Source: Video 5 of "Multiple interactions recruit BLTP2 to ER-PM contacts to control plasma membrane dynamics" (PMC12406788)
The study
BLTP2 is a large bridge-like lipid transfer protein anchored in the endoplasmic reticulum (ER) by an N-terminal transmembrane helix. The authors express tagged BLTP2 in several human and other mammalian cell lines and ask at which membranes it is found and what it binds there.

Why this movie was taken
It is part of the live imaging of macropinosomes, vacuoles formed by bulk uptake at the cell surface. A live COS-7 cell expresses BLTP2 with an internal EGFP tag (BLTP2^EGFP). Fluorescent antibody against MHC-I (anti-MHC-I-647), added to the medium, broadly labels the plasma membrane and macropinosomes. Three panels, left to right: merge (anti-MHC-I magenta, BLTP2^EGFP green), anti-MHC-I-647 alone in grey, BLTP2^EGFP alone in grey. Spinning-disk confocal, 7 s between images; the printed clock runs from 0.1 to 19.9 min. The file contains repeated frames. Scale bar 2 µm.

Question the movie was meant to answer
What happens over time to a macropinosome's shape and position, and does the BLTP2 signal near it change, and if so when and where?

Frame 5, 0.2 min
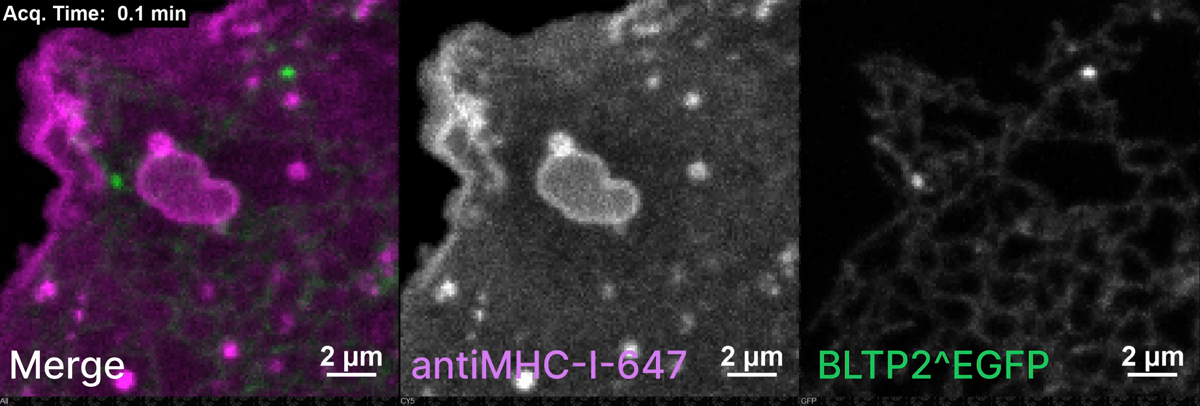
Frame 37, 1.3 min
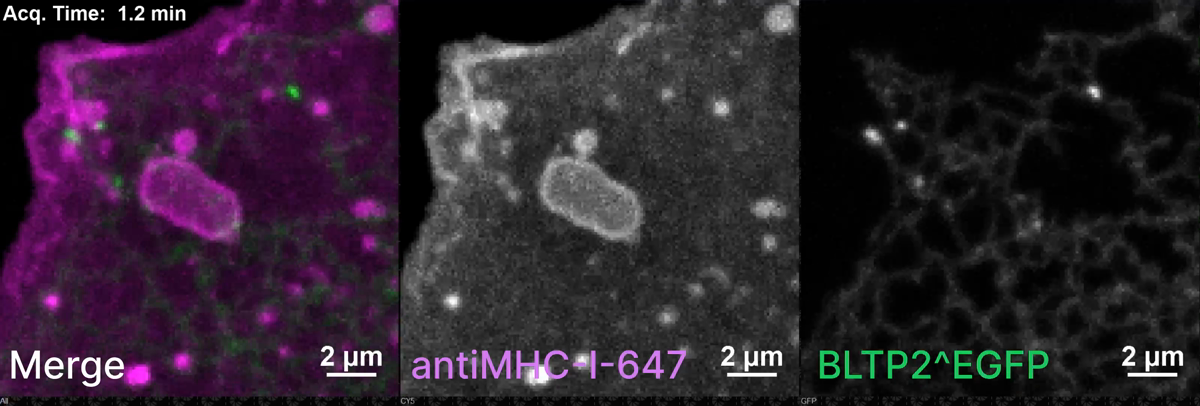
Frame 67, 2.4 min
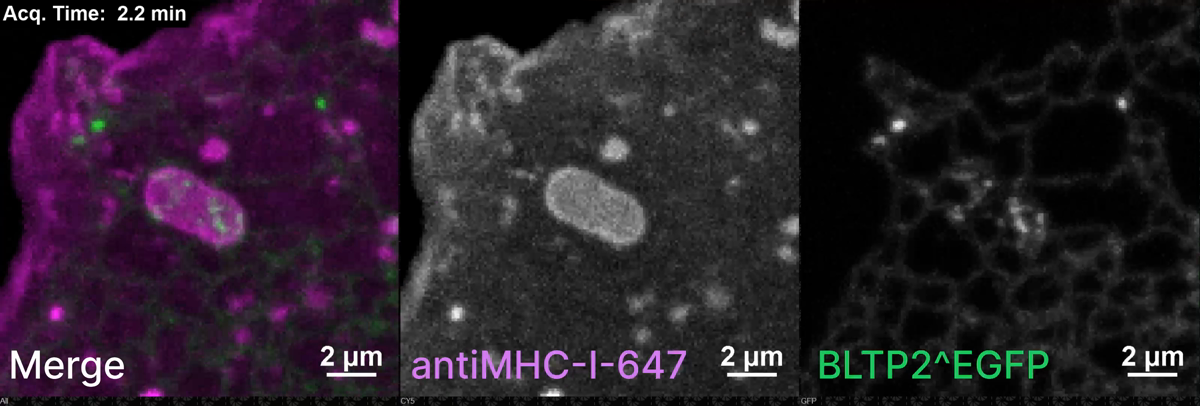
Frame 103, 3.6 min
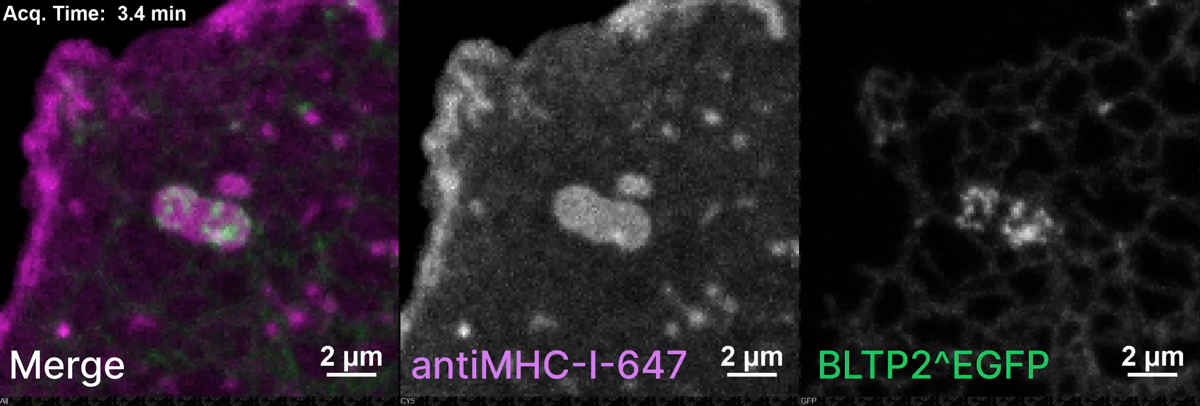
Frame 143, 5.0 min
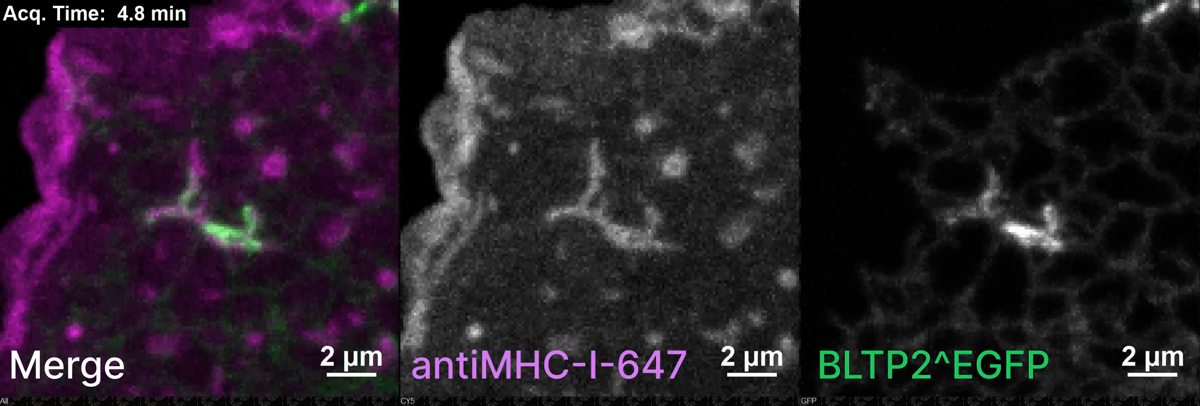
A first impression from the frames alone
BLTP2 contacts appear as separate patches on the two original lobes, one lobe after the other, minutes before collapse. Seen: the vacuole is two-lobed at 0.1 min. BLTP2 dots appear first on the inner end (about 1.0-1.2 min on the clock) and later on the margin-facing end (about 1.7-2.2 min). They grow into two reticulated clusters by 3.3-3.4 min. A BLTP2-poor band stays between them, where a shallow waist is seen again, and collapse follows only at 3.8-4.0 min. Inference: recruitment is nucleated locally rather than uniform. The two lobes may be separate vacuoles joined incompletely, each becoming competent at its own time. Alternatively, ER tubules may reach the ends more easily than the middle. Established: BLTP2 is ER-anchored, so a patch must be an ER contact, and its distribution depends on both ER access and the partner membrane. A simple one-step lipid switch over a continuous membrane would be expected to give a more even coat.

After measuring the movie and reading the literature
Lipid-transfer contacts coat a vacuole in two patches
On one large uptake vacuole (1 of 1 with two lobes) the lipid-transfer protein BLTP2 grew into two patches with a gap of about 1 µm, the inner patch about half a minute ahead, while the vacuole was already shrinking; why the gap stayed bare is untested.

A large macropinosome in a COS-7 cell is about to return to the cell surface. The first reader saw the ER protein BLTP2 arrive as two patches, one lobe after the other, minutes before collapse, and suggested local nucleation, perhaps on two partly joined vacuoles.

What cannot be settled comes first. There is one such vacuole (1 of 1; none in the three other movies opened). There is no separate ER marker, no lipid probe, and no BLTP2 z-stack. The cause of the pattern is untested.

What is seen is clear. BLTP2 rises at the inner end from about 0.9 min and at the margin end from about 1.3 min, reaching about 6 and 4 times mean ER at 2.7 min, while a band 0.8-1.0 µm wide stays near ER level until 2.8 min. Membrane label is even across the band. The order is a head start of 0.35-0.7 min followed by parallel growth. The vacuole already shrinks as BLTP2 rises, from 10.2 to 6.2 µm², as the paper describes; only tubulation comes minutes later. The gap fits the original notch loosely.

Two joined vacuoles are unlikely: no septum is seen, the waist is at most 0.22 µm deep, and the outline shrinks as one.

I favour ER access at about 50%. The gap is narrower than the median ER mesh hole of 1.25 µm, equal dips occur in 7-18% of random ER placements, and the site of the inner patch had more ER signal beforehand (1.59 against 0.70 at the margin). In Video 7 an ER loop at the vacuole brightens in place. Evidence on the other side is real: the gap began with as much ER signal as the future margin patch (0.84 against 0.70) yet stayed bare, earlier ER did not predict where BLTP2 was gained, and in the vacuole's own frame the ER ranking of the lobes reverses. Local membrane control keeps about 25%.

Nor is patchiness universal. A Video 6 vacuole has 2-7 separate patches, but the Video 7 vacuole has a nearly continuous arc.

The paper reports spots and patches, and Fig. 7 A shows these two clusters without comment; Fig. S5 B shows MHC-I only. Punctate ER contacts on a continuously labelled vacuole are known for phagosomes (PMC10550925). New here is only the arrangement and timing in one vacuole. An ER marker and PI(4,5)P2 probe in fast z-stacks would decide.

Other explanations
1. Local control by the vacuole membrane (lipid, FAM102 or N-BAR domains, curvature): about 25%. For: the gap and the margin lobe started with similar ER signal, but only the margin filled; early gain is not predicted by ER level. Against: no lipid or adaptor probe here; a diffusing lipid should cross 4.5 µm of continuous membrane quickly (inference from established diffusion rates).
2. Focus or section effect (top and bottom of the middle band outside the slice): about 13%. For: rim/core changes; Fig. S5 B shows a vacuole several slices tall. Against: MHC-I even across the gap. Not closed, since Fig. S5 B has no BLTP2 channel.
3. Two incompletely joined vacuoles: about 8%. For: waist and ordered onset. Against: no septum, waist at most 0.22 µm deep, parallel rise, shrinkage as one outline. Continuity was not tested by bleaching.
4. Noise, repeated frames, bleaching or saturation: under 2%; the several-fold rise spans more than 20 distinct images.

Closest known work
Nearest: PMC12406788 (opened; source): same vacuole, BLTP2 spots with shrinkage and tubulation. Left as new: the two-patch arrangement, 0.35-0.7 min head start, and late-filling gap, in one vacuole. PMC11839039 (preprint, matching passage opened): same wording. PMC10550925 (passages opened): punctate ER contacts (Sec22b, MAPPER) around phagosomes whose membrane is continuously labelled; same principle, different organelle and tethers. PMC12270902 (opened at search words only): BLTP2 at ER-PM contacts; nothing relevant found. PMC6408583 and PMC8203412: abstracts only.

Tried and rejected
Axial-dip test against ER texture: not significant. ER map as predictor: first read as evidence against ER access; the turnover control shows it is not decisive. At short lags, gain was again not positively predicted by the previous pattern (r 0.04 to -0.44; above control at p<=0.05 in 2 of 10 comparisons). Claim that patchiness is the rule: dropped, because Video 7 shows a nearly continuous arc. First masks included the satellite vesicle and were redone; masks from frame 113 on cut thin parts. Video 6 vacuole B: circle fit drifted, numbers discarded; vacuole A had a bright streak at its edge before recruitment, which inflates its early sector contrast. The Video 7 MHC-I crop in a check missed the vacuole. The ER reference falls by about a quarter over 4 min, slightly raising late fold values in all regions.

